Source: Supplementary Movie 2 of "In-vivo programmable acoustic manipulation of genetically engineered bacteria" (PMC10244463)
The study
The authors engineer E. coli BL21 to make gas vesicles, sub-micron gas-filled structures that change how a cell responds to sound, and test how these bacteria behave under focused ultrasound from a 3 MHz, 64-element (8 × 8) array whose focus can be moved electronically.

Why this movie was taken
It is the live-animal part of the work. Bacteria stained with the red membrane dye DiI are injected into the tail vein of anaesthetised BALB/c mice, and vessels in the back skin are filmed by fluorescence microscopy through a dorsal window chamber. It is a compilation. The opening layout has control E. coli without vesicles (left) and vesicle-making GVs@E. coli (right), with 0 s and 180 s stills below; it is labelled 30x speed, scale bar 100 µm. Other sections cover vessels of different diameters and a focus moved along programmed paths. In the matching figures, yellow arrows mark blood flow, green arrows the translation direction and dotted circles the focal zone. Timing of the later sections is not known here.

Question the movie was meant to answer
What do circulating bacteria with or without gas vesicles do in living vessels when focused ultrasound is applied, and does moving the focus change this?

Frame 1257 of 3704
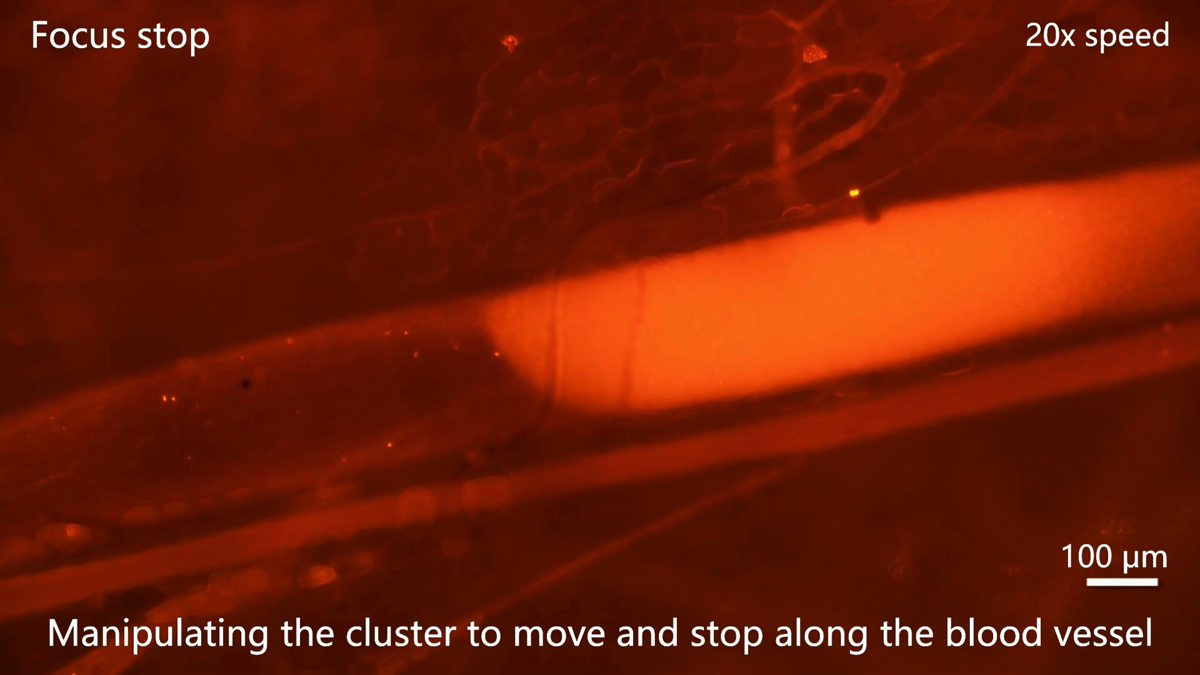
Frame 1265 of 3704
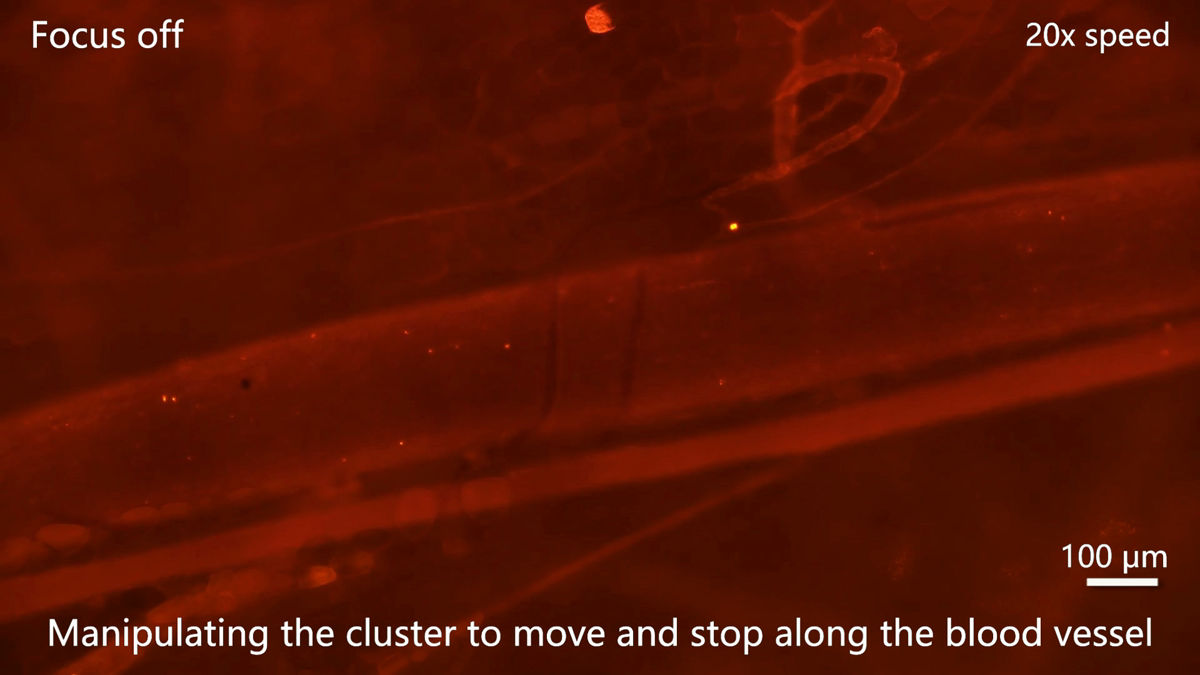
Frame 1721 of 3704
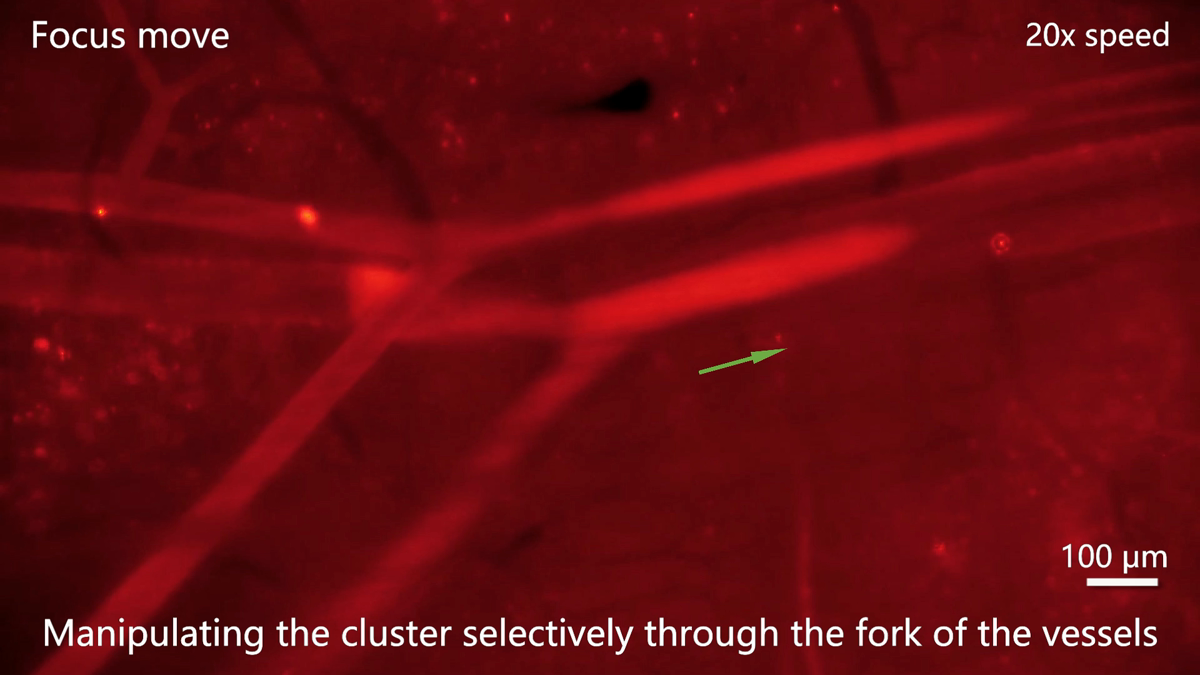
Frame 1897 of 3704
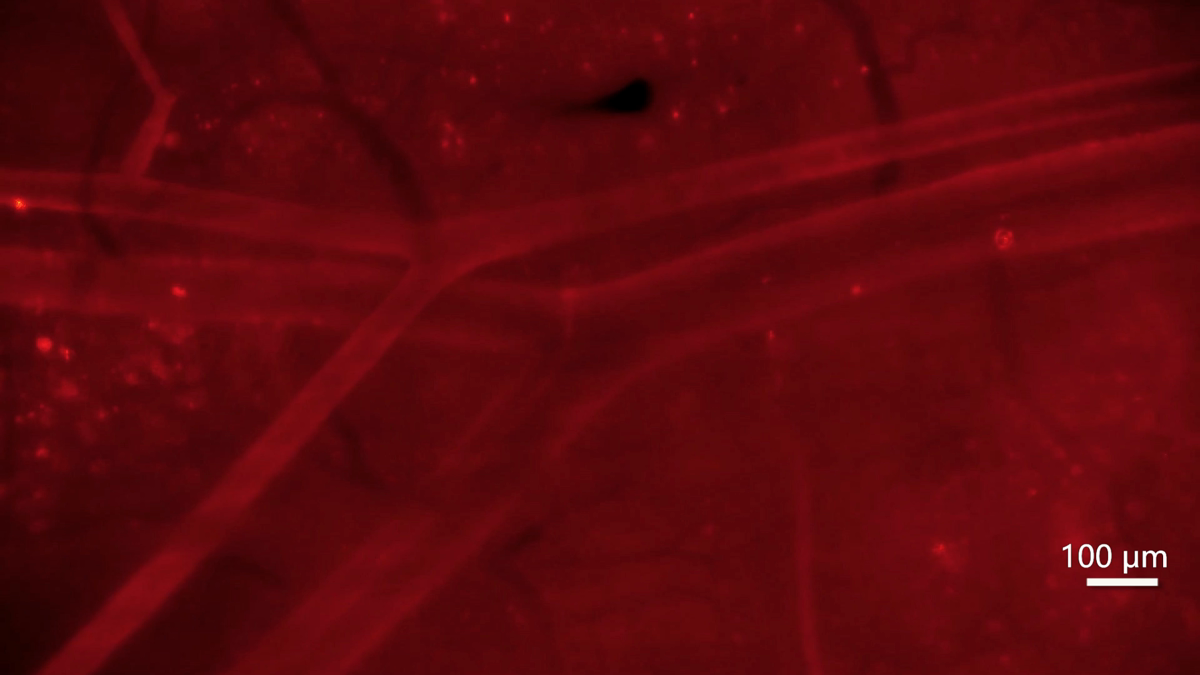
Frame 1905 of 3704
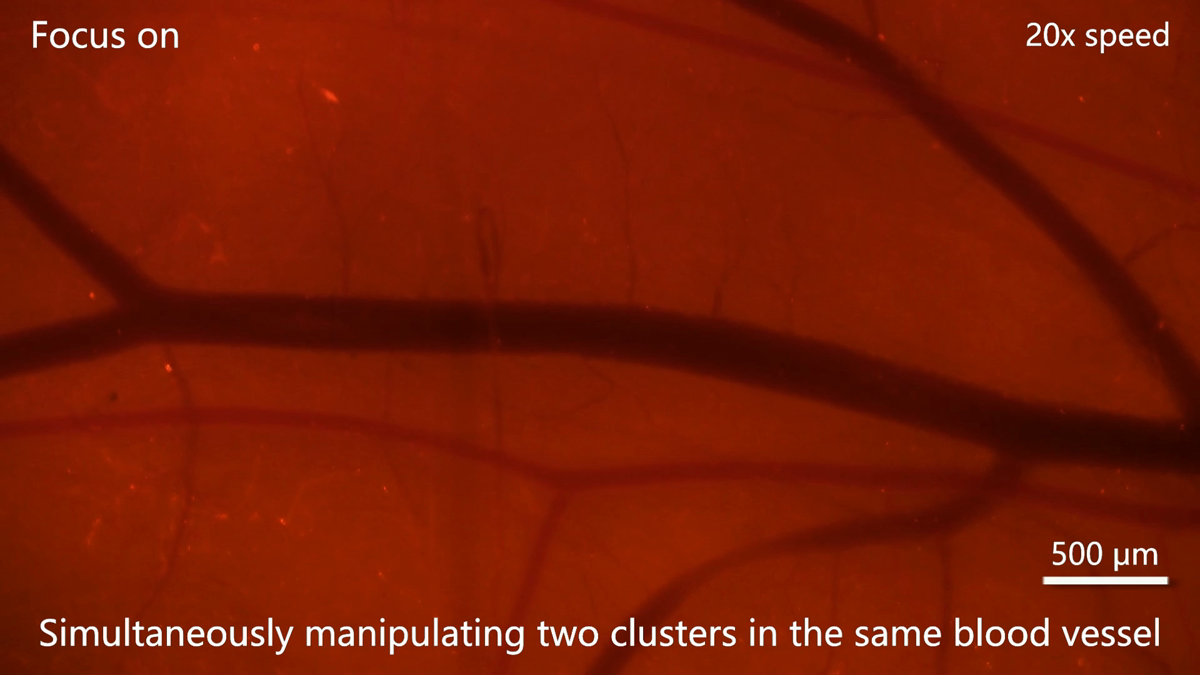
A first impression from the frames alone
One focus holds masses in two adjacent vessels with apparently opposite flow, and the masses are offset in opposite directions. Seen: at frames 1434, 1721 and 1742 the vein and its companion both hold an elongated DiI mass. The companion's mass extends farther out along the trunk than the vein's, with its far tip roughly 0.15-0.25 mm beyond. The release in note 10 suggests that vein blood runs toward the fork while the companion's trunk runs away from it. Each mass is therefore shifted toward its own downstream side. Inference: both sets of bacteria may share one acoustic well, with the offset set by drag against trap stiffness. A counter-current pair would then act as a built-in force gauge, cancelling uncertainty about where the focus is. It would also mean that arterial bacteria are captured, not only venous ones.

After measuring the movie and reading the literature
Ultrasound gathers bacteria in two opposite-flowing neighbouring vessels
At one vessel fork in one mouse, a steered ultrasound spot gathers gas-filled bacteria in a vein and in a narrower neighbour flowing the other way, but the gap between the two masses is mostly bacteria drifting downstream and does not measure trap force.

The force-gauge reading fails, and its direct tests (varied pressure, known focus coordinates, a smooth-muscle label) cannot be run here. What remains is a double capture in 2 of 2 trunk sweeps at one fork in one mouse.

At this fork a vein runs beside a narrower vessel with the same branching. As the focus sweeps out along the trunk, both hold bright bacterial masses. Their flows are opposite. In the companion, cells climb the lower branch and pass left, and trunk texture drifts outward in 4 of 4 time windows. In the vein, specks and the released mass run into the fork. The companion diverges as an arteriole would, but it is slow and unlabelled. Only 1 of 4 measured vessel-neighbour pairs in the movie shows this; neighbours in the 5a, d=130 and d=200 panels stay dim, which also argues against optical spill.

The offset is not an equilibrium. The companion's tip moves outward at 12.8 µm/s while the vein's edge advances and at 14.0 while it retreats, close to texture speed. For nearly the same vein-edge position the gap runs from 18 to 201 µm. The vein mass is cut off at its confluence. The authors' in vitro displacement, 413 µm at 4.3 mm/s, scaled to their 116 µm/s here, would give about 11 µm against 145-310 µm seen; linear scaling is my assumption.

A likelier account is one broad focus that collects bacteria in both vessels while each mass leaks along its own flow. The published circle covers both bands and the measured beam has one main lobe about 1 mm wide. Its sharper prediction, that the two upstream edges keep a fixed separation, held in sweep 1 (404-472 µm in 10 of 10 frames) and failed in sweep 2 (451 shrinking to 196 µm). A shared well is therefore plausible and unproven, and leakage as the mechanism is inferred.

Most of the idea is in the source: Fig. 5b prints both bands without comment, and the review file states that clusters shift with flow. Arterial and venous trapping of bubbles, with drag as a force measure, is also known. What I did not find in print is bacteria gathered at once in two counter-flowing neighbours by one focus: a small new case. The next test is to log focus coordinates and vary pressure and flow while following both upstream edges.

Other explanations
1. Steady drag against trap stiffness (first reader): about 10% as main cause. For: the authors report flow-dependent displacement in vitro, 413 µm at 4.3 mm/s. Against: the moving tip and variable gap above; and the authors' own v of about 116 µm/s for this fork would scale linearly to about 11 µm, far below 145-310 µm (inference; the in vitro conditions differ, and v probably refers to the vein).
2. Two acoustic maxima (side lobe, reflection): about 15%, raised because the edges lose step in sweep 2. For: no field map in the animal. Against: one main lobe, circle over both.
3. Optical spill from the vein: under 3%. Against: different extent and timing, and neighbours of saturated masses stay dim: 5a companion 130-155 against 247, d=200 neighbours 115-125 against 190-227. For: those neighbours do rise by about 5-25 grey levels.
4. Companion is a lymphatic or a sluggish arteriole: about 25%. For: slow texture and cells, lumen brighter than the vein. Against: diverging counter-current tree parallel to the vein. This concerns identity, not the double capture.

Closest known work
Nearest: PMC10244463 (source, opened): same frames, flow-dependent offset and downstream washing already stated. Left as new: reading both vessels of the fork together.
PMC8956268 (passages opened): zebrafish microbubbles trapped in dorsal aorta and posterior cardinal vein, force from Stokes drag. Differs: standing waves, single bubbles, not both vessels at once in the passages read.
PMC10514062 (passages opened): mouse brain microbubble swarms, mostly in veins and venules, fewer in arteries and arterioles, favoured by low flow. Differs: bubbles, no paired comparison in one focus found.
PMC10658455 (passages opened): hollow particles held by one focused beam in tubing; drag against trapping force. PMC7354944 (passages opened): bubble trapping forces in vitro. Lo et al. 2021, cited in the review file: not opened.

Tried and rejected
Centroid gap as force measure: changes sign, cut by both forks. First upstream-edge test (steepest gradient, window starting at the fork) gave 381-496 µm over f1415-1513 and 228-455 over f1695-1793; redone on a path through the fork with two thresholds, which kept sweep 1 near the turn and did not rescue sweep 2. A tip fit spoiled by a jump at f1709 was refitted. Texture speeds at the search limit were repeated with a wider limit. Automatic left-branch release speed spoiled by an outlier, unused. Offset from drawn focal circles dropped: they imply uneven steering speeds. Drift and optical spill rejected.

